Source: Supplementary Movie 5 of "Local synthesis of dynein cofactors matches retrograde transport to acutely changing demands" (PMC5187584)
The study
The authors grow embryonic rat dorsal root ganglion (DRG) neurons in three-compartment microfluidic chambers that isolate distal axons from cell bodies, change nerve growth factor (NGF) on the axons only, and study how cargo transport in axons is regulated.

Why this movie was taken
It is one of a set comparing NGF levels with and without protein synthesis inhibitors. Axons were kept at 5 ng/ml NGF for 24 h, pretreated with the protein synthesis inhibitor anisomycin (2 h according to the figure legend), then given 100 ng/ml NGF and LysoTracker Green for 15 min before imaging. LysoTracker marks acidic vesicles, in axons mainly late endosomes and autophagosomes. Single panel of an axonal field, apparently in false colour (dark blue dim, green to yellow-white bright). One image every 13 s for about 4 min, 19 frames. No scale bar or clock is visible, and the direction of the cell bodies is not marked.

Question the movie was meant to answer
How do LysoTracker-positive particles behave in NGF-stimulated axons when protein synthesis is inhibited: do they move or stay, how far, and in which direction?

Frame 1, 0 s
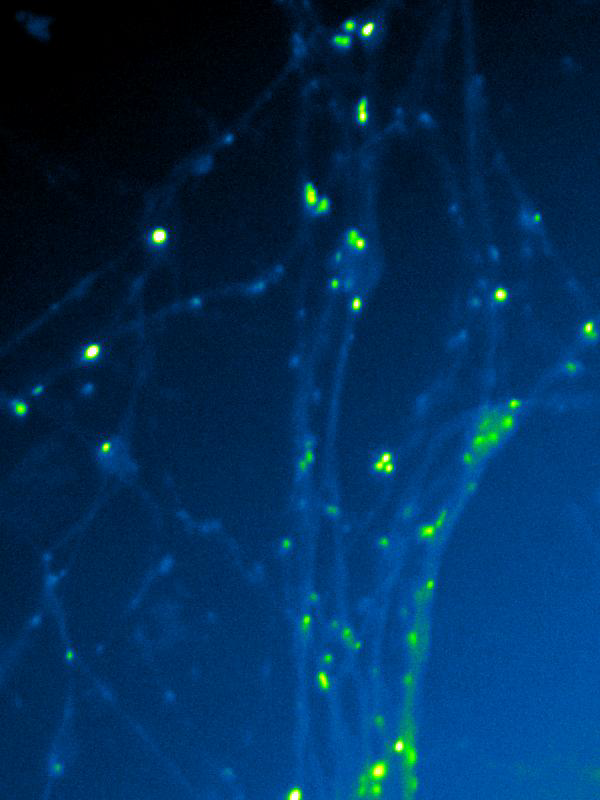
These are distal sensory axons, separated from their cell bodies, running singly and in bundles along the culture floor. In each axon, microtubules point their plus ends toward the tip. In other neurons, autophagosomes form largely in distal axons, acidify by fusing with late endosomes or lysosomes, and are carried to the cell body by dynein, while kinesins pull outward. NGF binding to TrkA can raise demand for this transport, and axonal ribosomes can translate local mRNAs, possibly including those for dynein regulators. Anisomycin blocks peptide elongation, so the experiment asks whether acidic vesicles still respond to an NGF rise without new protein.

At the start, the axons already hold many acidified compartments: LysoTracker marks discrete puncta along thin neurites, tight clusters of two to four, and dense accumulations in the thick bundle and its swelling. Dimmer swellings along the thin branches are probably varicosities, where organelles often pause. The clusters could be stalled vesicles, several organelles held at one site, or overlapping axons; some of the diffuse signal in the bundle is probably out-of-focus vesicles. The axons look mostly continuous, without widespread fragmentation. One frame cannot separate parked from moving vesicles, and without a marked cell-body side, direction along an axon cannot be called retrograde or anterograde.

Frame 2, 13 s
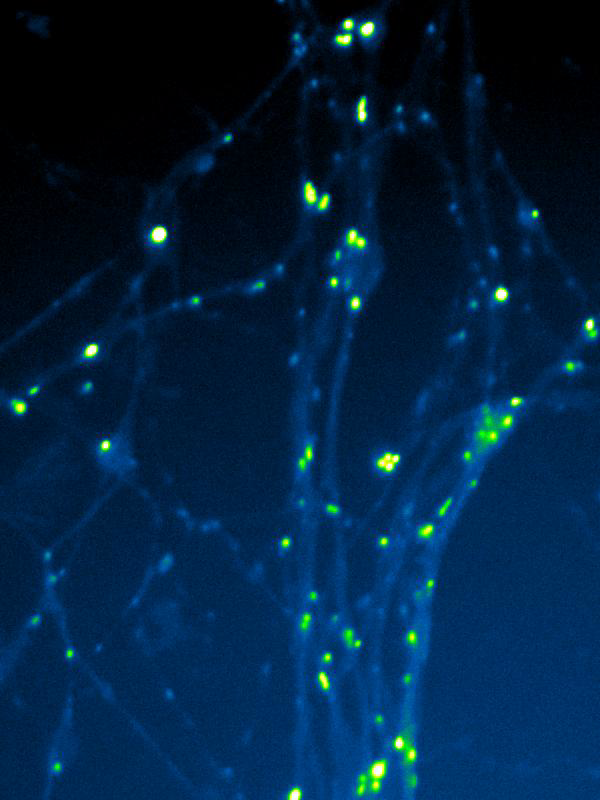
Most of the acidic compartments stay parked over these 13 s, while one shows that transport has not stopped completely. In the thick bundle, an elongated LysoTracker-positive organelle slides along the axon toward the swelling, by a little less than its own length, and draws away from a bright neighbour that holds its place. Motors have probably pulled it along microtubules, though whether dynein or kinesin did so cannot be told. Its displacement is small for fast transport, which in many axons approaches 1 µm/s, so this could be a brief run or a slow one.

Puncta in the thin axons and varicosities otherwise keep their positions, consistent with tethering or inactive motors. The isolated cluster now shows about four lobes instead of three, suggesting local jostling or better resolution of organelles already there. The sharper puncta do not establish acidification, because the background fell across the whole field. One interval cannot assign this quiet to anisomycin.

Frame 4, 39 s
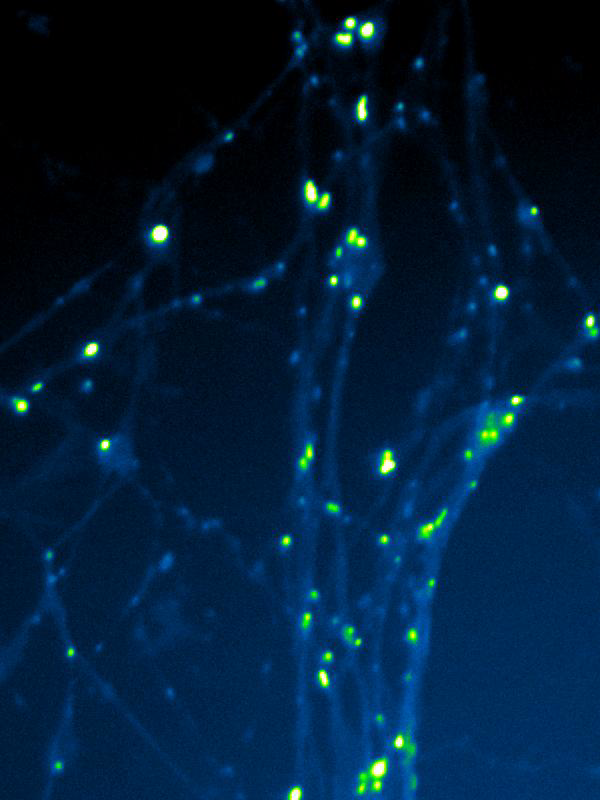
Transport along these axons is sparse, and its persistence differs between organelles. In the thick bundle, the elongated LysoTracker-positive organelle gains slightly more ground toward the swelling by 26 s, then reverses and reaches its parked neighbour by 39 s. Its earlier run therefore yielded no lasting net transport. Opposing kinesin and dynein may be competing on it, though slack, tethering or a short microtubule track could also turn it back. Contact does not show fusion.

A dim acidic vesicle in a thin axon near the top behaves differently, advancing in the same direction over both intervals by several times its own diameter in total. Processive transport therefore persists under anisomycin, probably using motors already present.

The isolated cluster rearranges from four visible lobes to a more elongated group without leaving its site, supporting jostling of confined organelles. Most other puncta stay parked. Several dim in place, which could reflect focus or bleaching and does not establish loss of acidity.

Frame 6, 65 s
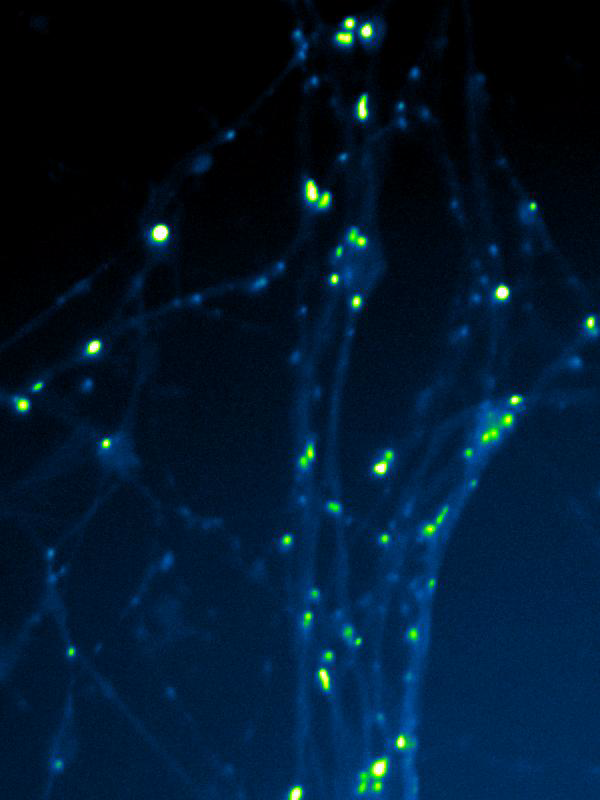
A few acidic vesicles make short, interrupted runs while most stay parked, so the motors can still engage under anisomycin but rarely produce lasting travel. Among the thin lower axons, a bright LysoTracker-positive vesicle appears just beyond an elongated parked organelle at 52 s and is no longer separate at 65 s, when that organelle looks slightly longer. Perhaps the vesicle left and returned, or arrived along the axon and docked or overlapped there. It may equally have run on unseen, because 13 s between images is too coarse to follow a fast mover.

In an axon beside the thick bundle, a dim vesicle advances by several diameters and then stops, suggesting a motor pause or local tether. Near the top, another dim vesicle creeps steadily by about its own diameter. The isolated cluster stretches, then one small lobe draws away from its brighter mass. Its organelles are therefore separable, though still held at that site.

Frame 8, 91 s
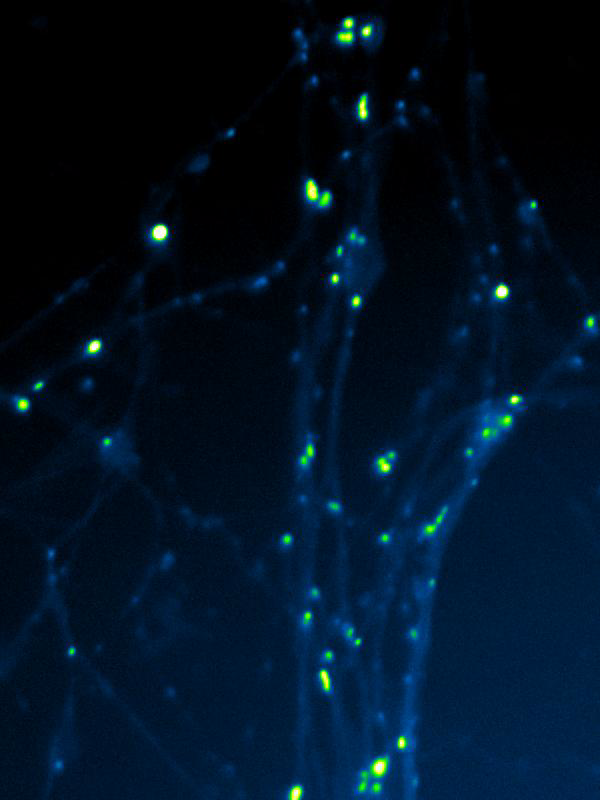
Acidic transport becomes quieter still: nearly every LysoTracker-positive organelle holds its place, including the very bright one where thin branches meet and the smaller ones strung along those branches. The elongated organelle in the thick bundle remains against its neighbour, so its reversal has been followed by a pause with no new run. Local tethering, inactive motors or balanced opposing motors could each hold it there.

The dim vesicle that had been creeping along its thin axon advances by less than its diameter and stops. The isolated cluster gathers its brighter mass into a compact group, while the small lobe that drew away at 65 s stays separate beside it. This supports organelles shuffling in confinement over net transport.

A few organelles fade where they sit. In the central varicosity, one of an adjoining pair loses about two thirds of its signal between 78 and 91 s, while other organelles in the same varicosity lose about a tenth. A general focus or illumination change cannot fully explain that; the organelle may have lost acidity, moved in depth or lost an overlapping partner.

The quiet fits limited recruitment of vesicles to motors under anisomycin, but this movie alone cannot show that blocked translation causes it.

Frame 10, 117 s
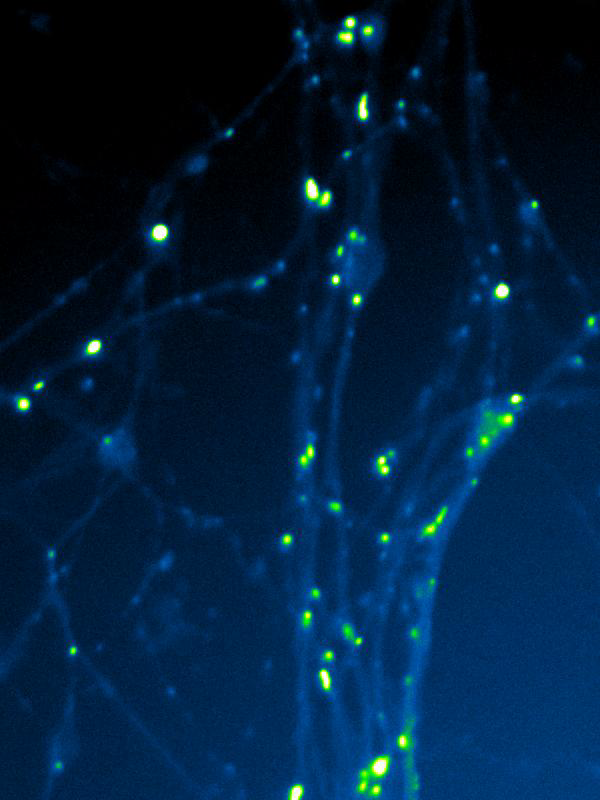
Transport stays sparse over these 26 s, yet two acidic organelles show that motors can still engage. Beside a bright parked punctum in a thin axon between the central axons and the thick bundle, a dim LysoTracker-positive vesicle appears at 117 s, already clear of it. It may have left that site or come into focus there. In the bundle's swelling, one punctum shifts along the bundle by about its own diameter between 104 and 117 s, toward the elongated organelle. Nearly all other organelles hold their places, including the elongated one beside its neighbour and the dim vesicle that had crept earlier. With axons still continuous, this looks more like cargo tethered or poorly engaged with motors than like tracks that have broken down.

The isolated cluster tightens at 104 s and opens into separate lobes at 117 s, again without leaving.

LysoTracker signal rises across axons and background together at 117 s, so it does not show a wave of acidification. Many puncta recover, so much of their dimming was optical. The varicosity organelle that dropped sharply by 91 s does not recover, which sets its loss apart.

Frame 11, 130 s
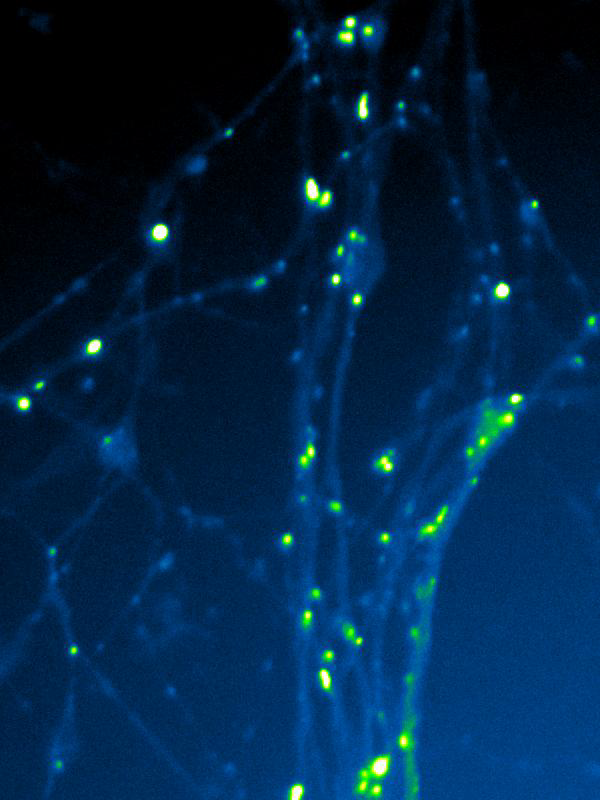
A dim acidic vesicle begins to travel in the thin axon between the central axons and the thick bundle. First separate from the bright parked punctum at 117 s, it moves a little farther away by 130 s, by less than its own diameter, while the punctum stays in place and stays bright. Motors have probably engaged it, though one short step could also be a release from a tether.

Other organelles along the thin branches and lower axons hold their places, and the elongated one in the thick bundle still lies against its neighbour. It has been parked there for about 90 s, longer than its initial run and reversal combined. That favours a stable hold, such as a tether or disengaged motors, over a brief motor pause, though balanced opposing motors could also produce it.

The isolated cluster again rearranges on the spot. Its two brightest lobes shift relative to each other, and a dimmer lobe now shows on the side away from the thick bundle, so being held at one site does not mean being rigidly fixed.

Diffuse signal strengthens along the thick bundle, but the nearby background rises too, so this is not evidence of new acidic vesicles arriving.

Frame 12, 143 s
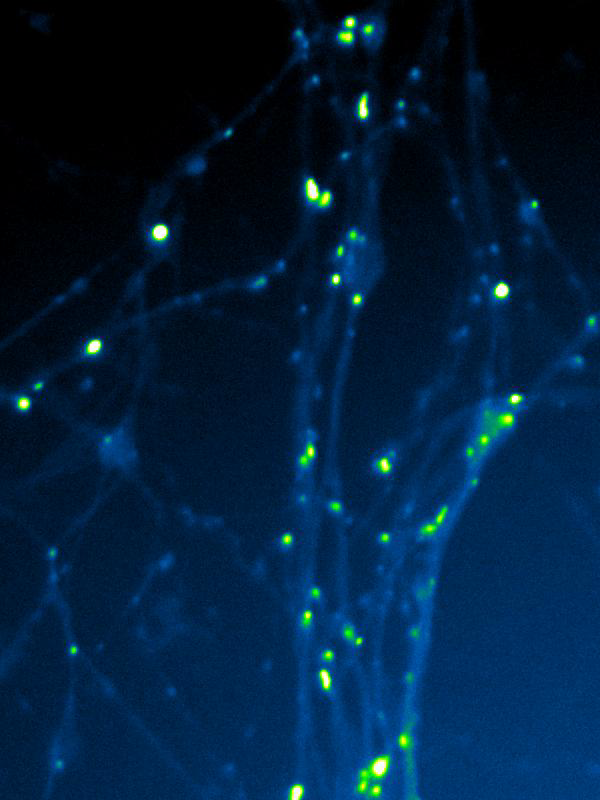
One acidic vesicle is now clearly travelling under anisomycin while the rest stay parked. In the thin axon between the central axons and the thick bundle, the dim vesicle advances by about one and a half of its diameters in 13 s, farther than its previous step and in the same direction. Motor transport along microtubules explains a repeated step along the axon better than loose jiggling, and shows that the block on movement is not complete.

The paired organelles in the thick bundle keep their arrangement, extending that hold to about 100 s, and the puncta in other thin axons, branch points and varicosities stay put. Stationary cargo is spread across many separate axons, so a block in one axon is unlikely to explain it. Weak motor engagement or widespread tethering fits better, although whether anisomycin causes it needs the untreated comparison.

The isolated cluster also reorganises. Its two bright lobes draw into a compact, upright pair, and the lobe facing away from the thick bundle is barely separate. That organelle has probably slid behind or against the others, since overlap alone could hide it and fusion is not shown.

Diffuse signal in the thick bundle falls along with the background, supporting the view that its earlier rise was not an arrival of vesicles.

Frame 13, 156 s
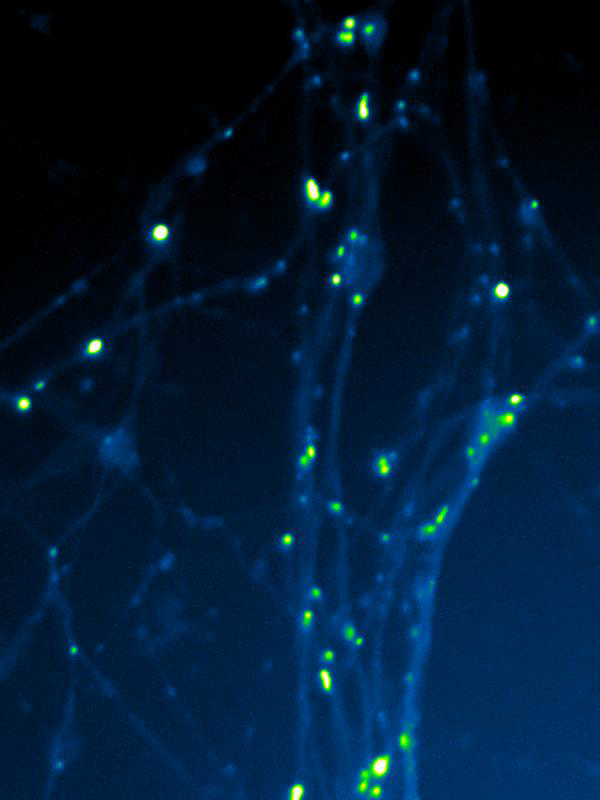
The dim vesicle between the central axons and the thick bundle keeps running, covering about one and a half diameters again in 13 s. It has travelled about three and a half diameters in one direction since 117 s, so a persistent run is still possible well into the recording. Other acidic organelles along the thin branches, in the varicosities and in the lower bundles keep their places, and the elongated organelle in the thick bundle has lain against its neighbour for nearly two minutes. The field therefore holds rare moving vesicles among many parked ones.

The bright punctum beside which that vesicle first appeared now loses about half its signal in place, while bright organelles in other axons change little. Overall fading is an unlikely full explanation. The traveller's departure does not explain it either, because the punctum was still bright after the two were separate. It may have shifted in depth, lost acidity, or released another vesicle too dim or fast to see.

The isolated cluster loosens slightly, its upright pair becoming two more distinct lobes. This continues local shuffling without travel.

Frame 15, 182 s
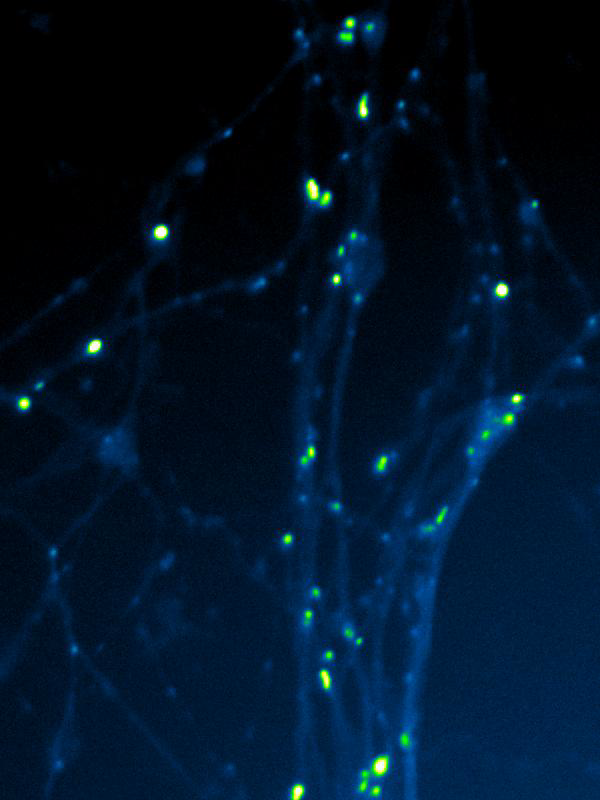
The one travelling vesicle stops, leaving the axons without a clear run. In the thin axon between the central axons and the thick bundle, it gains only about half its diameter over these 26 s, most of it by 169 s. The punctum in the bundle's swelling that shifted by 117 s slips about half a diameter back by 169 s, so that move was not lasting transport. The elongated organelle has lain beside its neighbour for almost two and a half minutes, and the bright organelles at branch points and along thin axons hold their places. Holds this long on many axons point to stable anchoring or persistently weak motor engagement, with a few cargoes alternating between runs and pauses.

The isolated cluster keeps its upright pair until 169 s, then draws into a single slanted mass by 182 s. The lobes have probably slid over each other, since overlap would look the same as fusion.

Many puncta fade at 182 s along with axons and background, which is probably optical. The organelle at the lower end of the central varicosity is different: it loses more than half its signal between 169 and 182 s while others in that varicosity change little. Lost acidity, a shift in depth or an unseen departure could each cause that.

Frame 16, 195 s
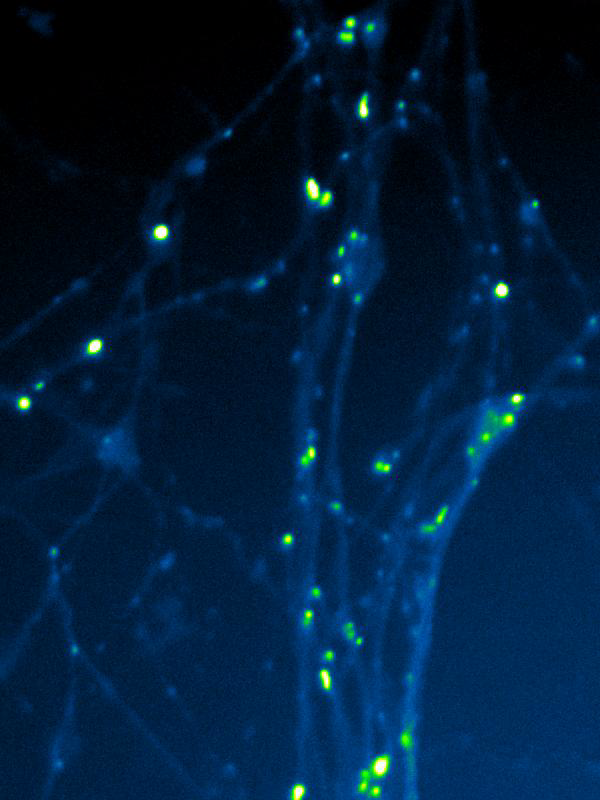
The small vesicle that stopped by 182 s now slips backward, by a little more than its own diameter, along the thin axon between the central axons and the thick bundle. A reversal on the same path suggests that it remains attached to the track and feels opposing motors, though recoil on a loose tether could also pull it back. Either way, its direction of travel is not fixed.

The isolated cluster reopens in place. The slanted mass of 182 s resolves into two bright lobes lying side by side, and the faint separate lobe on the side toward the thick bundle shows more clearly again. This supports the earlier reading that the lobes had overlapped rather than fused. Short motor tugs, or passive jiggling, could turn the group without carrying it along the axon.

Elsewhere, bright LysoTracker-positive organelles hold their places, and the elongated one has now lain against its neighbour for just over two and a half minutes.

Many puncta brighten again with the axons and background, so their fading at 182 s was mostly optical. The organelle at the lower end of the central varicosity recovers only slightly and stays far dimmer than its neighbours, so its loss is not explained by the shared dimming.

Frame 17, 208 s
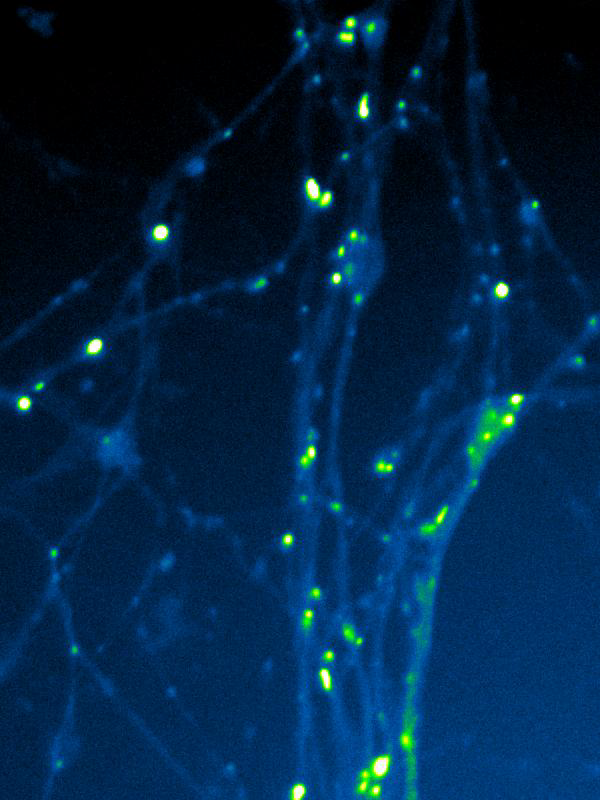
Acidic transport remains stalled apart from one small back-and-forth. In the thin axon between the central axons and the thick bundle, the vesicle that slipped back at 195 s returns forward by somewhat less than its diameter, close to where it had stopped at 182 s. It now oscillates about one site, as expected for cargo under opposing motors or on a loose tether. No other LysoTracker-positive organelle makes a clear run. The elongated organelle in the bundle still lies against its neighbour, now for nearly three minutes, so a durable hold remains more likely than a pause between runs.

The isolated cluster is quieter than before. Its two bright lobes stay side by side and the dimmer one keeps its place toward the thick bundle, so its organelles probably rest between bouts of shuffling.

LysoTracker signal strengthens along the thick bundle and its swelling, but thin axons, parked puncta and background brighten too. A focus or illumination change, showing most where many axons overlap, explains this better than an influx of vesicles or NGF-driven acidification, because no discrete organelle can be followed into the bundle.

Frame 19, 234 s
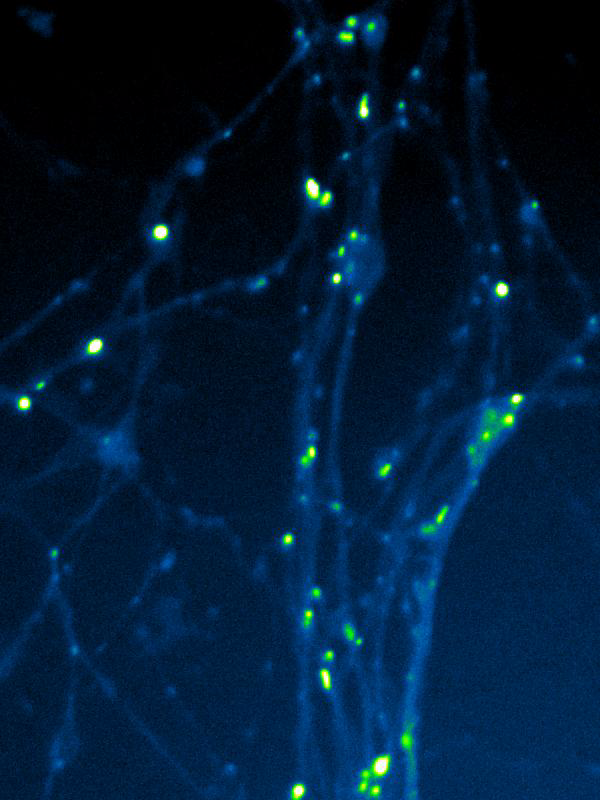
The axons end the movie with almost every acidic organelle parked and no LysoTracker-positive vesicle making a clear run. The small vesicle between the central axons and the thick bundle has settled near the end of its run, shifting by only a fraction of its diameter over these 26 s. The elongated organelle in the thick bundle has stayed against its neighbour for more than three minutes since its reversal, so this hold has lasted to the end of the recording.

The isolated cluster still rearranges: its two side-by-side lobes draw into one slanted mass by 221 s and stay so at 234 s, with the dim lobe faintly beside them. It took a similar shape at 182 s and then reopened, so overlap of confined organelles is again likelier than fusion.

LysoTracker signal falls along the bundle, puncta and background together, which supports an optical cause for the rise at 208 s.

Overall, a few vesicles travelled, each only for a few diameters, despite the NGF rise. The last run came two minutes or more into the recording, so motility was rare throughout rather than shut down early. This fits a need for new protein to mobilise cargo, but anisomycin's effect can be judged only against NGF-stimulated axons without inhibitor.

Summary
In sensory axons, dynein and kinesins move acidic late endosomes and autophagosomes along microtubules, while tethers or idle motors hold them still. NGF might raise transport through new axonal protein, which anisomycin blocks. From 0 s, LysoTracker-positive organelles sit in thin axons, varicosities and a thick bundle. Most stay parked throughout.

Movement is rare and brief but not confined to the start. One elongated organelle in the bundle runs toward the swelling by 26 s, then reverses to its neighbour by 39 s and remains there. A dim vesicle in a thin axon advances about five diameters from 13 to 39 s, then creeps and stops by about 91 s. Another, beside the bundle, moves about three diameters from 39 to 52 s and then nearly stops. A later one, between the central axons and the bundle, runs about three and a half diameters from 117 to 156 s, stops, slips back at 195 s and settles. The isolated cluster keeps rearranging at one site to the end.

Axons stay continuous, so gross track breakdown is unlikely. Tethering or weak motor engagement fits better, but the movie cannot separate them.

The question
Largely answered for movement, not for direction. In these NGF-stimulated, anisomycin-treated axons most LysoTracker-positive particles stay: frames at 65, 130, 182 and 234 s show nearly the same arrangement. The few movers travel from about one organelle length to about five diameters. Without a scale bar, micrometres cannot be given.

Reversals are visible, but retrograde or anterograde cannot be assigned because the cell-body side is unmarked. Fast or dim vesicles could be missed at 13 s intervals.

The companion movie of NGF-stimulated axons without inhibitor is much livelier: about 18 to 26% of its brighter particles are no longer at their place one image later, against about 5% here, and 6 to 11% at the low-NGF baseline. This fits a need for new protein in the NGF response. Each is a single field, fading can count as loss, and the baseline field itself quietens with time, so replicates must decide. Parking alone is not abnormal: about half of autophagic vesicles in the uninjured rat optic nerve are stationary over 5 min (PMC11134632). LIS1, a dynein regulator, promotes retrograde transport of LysoTracker-labelled organelles in cultured DRG axons (PMC9025594), so it is one plausible protein to test.

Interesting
First, the isolated cluster repeatedly opens and closes without leaving (65, 130, 182, 234 s). Its organelles may share a loose tether or feel opposing motors. I am confident of the rearrangement, but not of the cause. Faster super-resolution imaging with acute dynein or kinesin inhibition could test this.

Second, some organelles lose signal abruptly and for good while close neighbours do not: one in the central varicosity between 78 and 91 s, another at its lower end between 169 and 182 s, and the punctum in the large swelling of the thin branches, bright at 65 s and weak from 130 s. I am confident that the fading is selective, so shared focus or illumination changes are not enough. Lost acidity, perhaps from light damage, a local shift in depth, or departure remain open; z-stacks with a ratiometric pH probe plus LAMP1 would help.

Third, the late traveller first appears at 117 s beside a bright parked punctum, which itself fades by 156 s. Parked organelles may sometimes release a vesicle that motors then carry. Confidence is high for the run, low for the release. Imaging every second with LAMP1 and LC3 labels would show whether one organelle buds from the other.

